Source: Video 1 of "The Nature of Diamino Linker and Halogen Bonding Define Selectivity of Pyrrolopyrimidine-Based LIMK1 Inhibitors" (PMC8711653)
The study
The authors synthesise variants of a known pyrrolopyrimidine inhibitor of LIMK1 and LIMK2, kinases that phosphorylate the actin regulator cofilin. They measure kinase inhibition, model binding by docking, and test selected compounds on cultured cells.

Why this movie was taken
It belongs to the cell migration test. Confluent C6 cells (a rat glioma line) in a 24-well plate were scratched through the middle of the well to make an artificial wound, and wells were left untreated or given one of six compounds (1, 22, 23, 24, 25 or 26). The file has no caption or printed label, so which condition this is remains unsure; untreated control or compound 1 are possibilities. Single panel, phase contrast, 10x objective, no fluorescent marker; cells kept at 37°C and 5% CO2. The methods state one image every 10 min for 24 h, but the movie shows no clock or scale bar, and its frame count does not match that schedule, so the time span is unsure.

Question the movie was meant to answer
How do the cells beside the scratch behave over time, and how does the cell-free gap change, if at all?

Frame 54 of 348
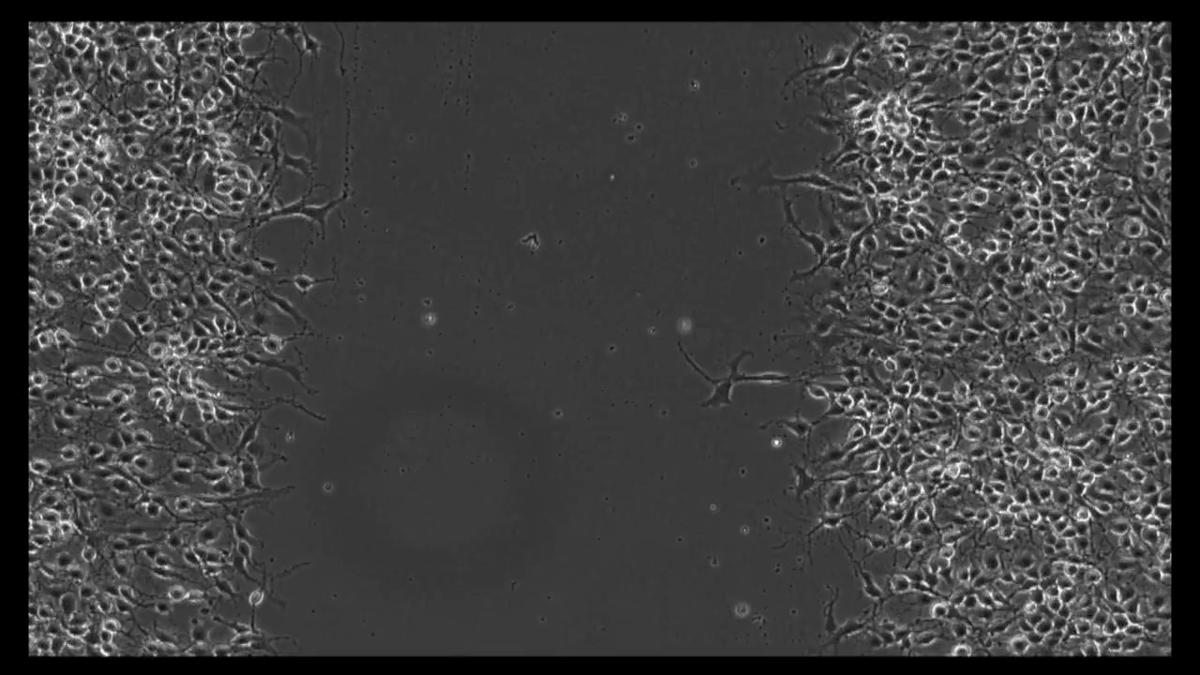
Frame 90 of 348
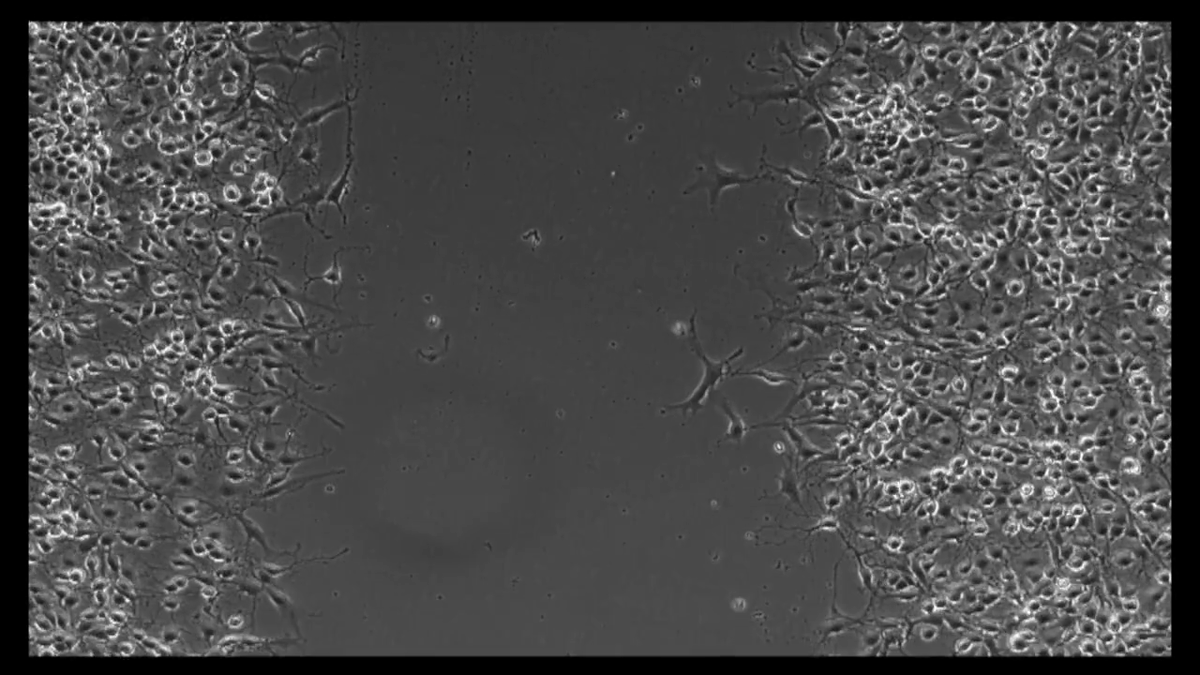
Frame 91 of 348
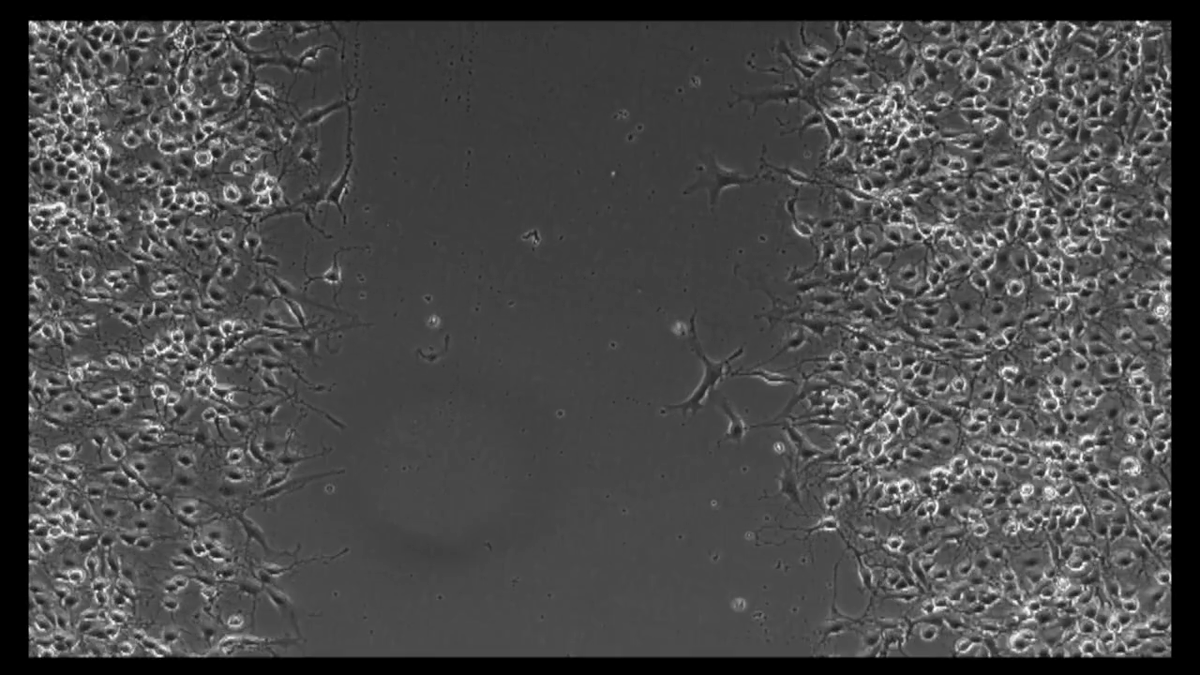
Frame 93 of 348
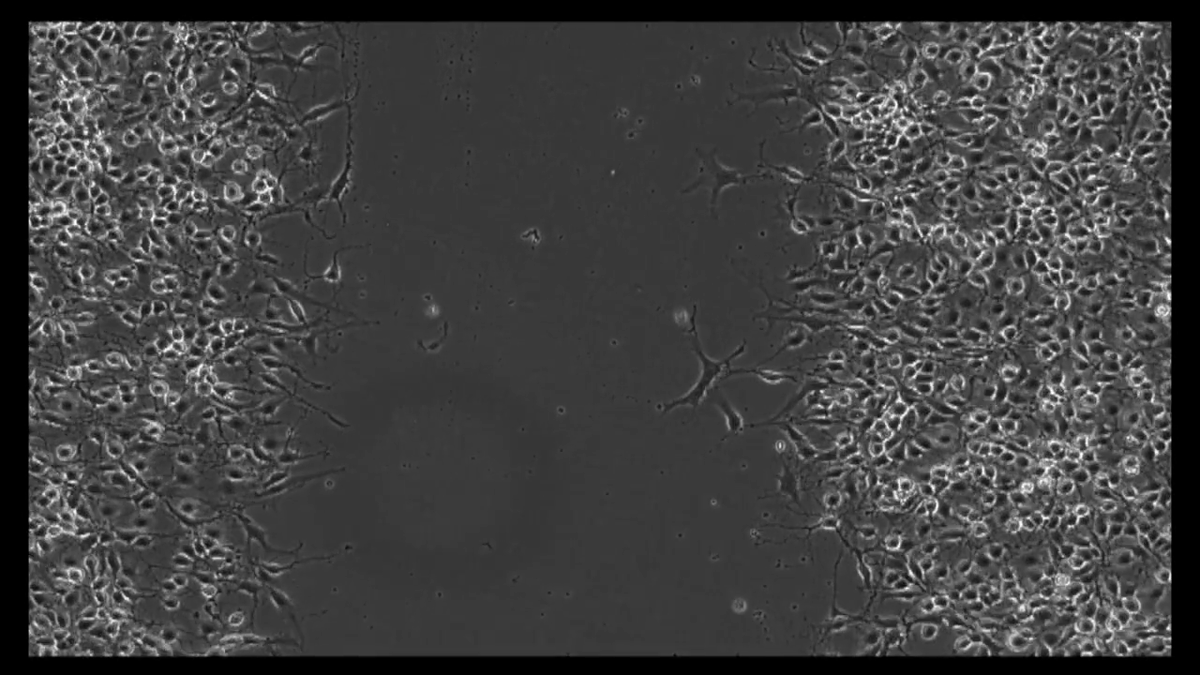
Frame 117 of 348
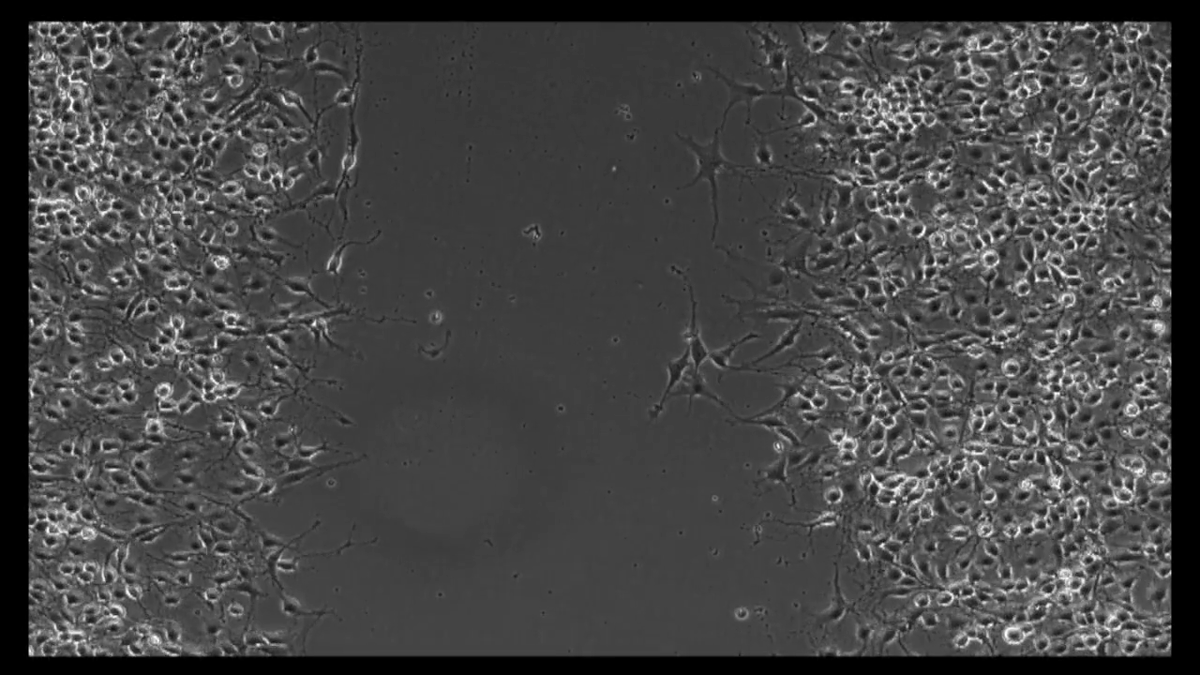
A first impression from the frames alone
Several unrelated leading processes end on or beside particles that lay in the gap before the cells arrived. Seen: the first leader sends a long arm to a refractile body in the gap (about frames 50 to 117). The upper daughter's tip appears to lie at a small particle (about 172 to 229). The tip cell of the cluster reaches a fragment present since frame 1 (about 298 to 338). The left central process grows up to the area of the settled curved object (about 205 to 238). Particles are sparse, so repeated hits look more frequent than expected, although no chance test was made. Inference: particles left by the scratch may be adhesive, may release cues, or may be where randomly probing tips get caught and stabilised. If so, scratch debris would help decide which cells lead. Only the cluster-tip contact was followed to an outcome, and its body did not follow.

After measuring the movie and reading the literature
Debris contacts near chance; one cell followed scratch
In one scratch-assay movie, glioma cell processes touched static debris no more often than matched empty spots, while a single cell whose tip met a dotted scratch line turned and climbed along it, which suggests but does not prove guidance by tool marks.

Tests the stronger claims need but that were not run: cell orientation and travel along scratch lines against parallel decoy lines in all movies, blind scoring of tips, and a planted control in Video 2. No tool calls remain.

The first reader saw leading processes of scratch-edge C6 cells end on particles in the gap and suggested that debris helps choose leaders. After drift correction, 1 of 4 named contacts stands as described, 2 stand in part and 1 is a miss. The right cluster's tip cell reaches a fragment present since frame 1, and a thread stays attached when the process thins. The first leader's arm touches a refractile body that moves, and grows past it, while its other tip carries off a dark particle. The upper daughter's tip passes beside its particles. On the left, a thread reaches a curved object that settled only later, and another process runs through small particles.

A naive test suggested a threefold excess, but subtraction residues make false tips. With particles and nearby decoys masked alike, 27-36 of 145 particles were ever touched in Video 1 against 29-44 of 145 decoys. The test found planted targets, 31-33 of 38 against 12-15. Two results lean the other way. The 56 strongest particles were touched 16-20 times against 10-18. In Video 2, 76-81 of 438 particles met a process against 57-68 decoys, in all four draws. So a preference for larger or fixed debris is open, and the negative result holds for Video 1 only.

One event stands out. A dotted scratch line exists before cells arrive. A tip meets its end at frames 50-60, a process extends up it, and the cell body lies along it by 100-117. The new ridge covers 78% of the line's rows at frame 100, against a median of 18% at x 325-345. But columns x 313-315, near another faint line, were higher at some frames, so this is one cell on one measured track. In Video 4 a few isolated cells lie along a line, uncounted; in Video 5 a dense front crosses one without turning.

Seen: one cell along the line. Untested: whether groove, residue or wound-edge alignment caused it. The nearest paper I opened, PMC3012734, shows search and capture of growth-cone filopodia on printed lines, so only the scratch-assay setting is new. The source paper's text passages, Figure 3 and the searched supplement do not mention it. The finding is mostly ordinary, with a modest caution about tool marks.

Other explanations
(a) Adhesive or cue-releasing debris recruits leaders (first reader). For: lasting thread to the fragment; particle carried at a tip; strongest particles higher in 4 of 5 draws; Video 2 process contacts higher in 4 of 4. Against: no excess among 145 particles in Video 1; 1 of 4 listed contacts is a miss; the leaders were already in the gap before contact. About 15%.
(b) Chance contact followed by capture on some larger or fixed debris. For: the thread; Video 2 process-frames 254-266 against 173-250. Against: tip dwell in Video 1 is not longer on real particles than on decoys (tip-frames 60-84 against 66-104). About 30% for a minority; compatible with the main explanation.
(c) Debris is moved by cells. Seen for the refractile body and the carried particle, not for the fixed fragment.
(d) The line-following cell merely turned parallel to the wound edge. For: vertical ridges at x 313-315 and, late, at x 360-400; one cell only. Against: exact overlap with the pre-existing line and start at its end. About 20-25%.
(e) Drift, blending or compression artefact: explains the false threefold excess in the naive test; under 5% for the track event, which spans many acquisitions.

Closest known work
PMC3012734 (opened, passages read): growth-cone filopodia search at random, are captured when they align on a laminin line and stay stable for hours. Same: probing, capture on a line, growth along it. Differs: neuron-like cells on designed lines; here one glioma cell on an accidental scratch track. PMC3176770 (search result opening only, not opened): Schwann cells move parallel to microgrooves. PMC6689027 (search result opening only, not opened): pulled fibronectin beads sustain filopodia growth. Three searches on debris, particles and scratch damage showed no result that tests stray debris as a leader cue; results beyond their openings were not read. Left as new: only the setting, one scratch-assay example of known line guidance, plus a negative chance test for isolated debris in one movie.

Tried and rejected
Cumulative drift registration gave a false x drift of about -14 px and was replaced by particle templates. A first mask segmentation was too thick. A first chance test ended without printing statistics. Its rerun gave a threefold excess, rejected because particle residues make false tips; the masked decoy test did not show it in Video 1. In the naive test, groove particles alone were not significant (p 0.11 and 0.13); column occupancy was used instead, and it also rose at x 313-315. A literature search on scratch-guided glioma or astrocyte processes gave no direct match.

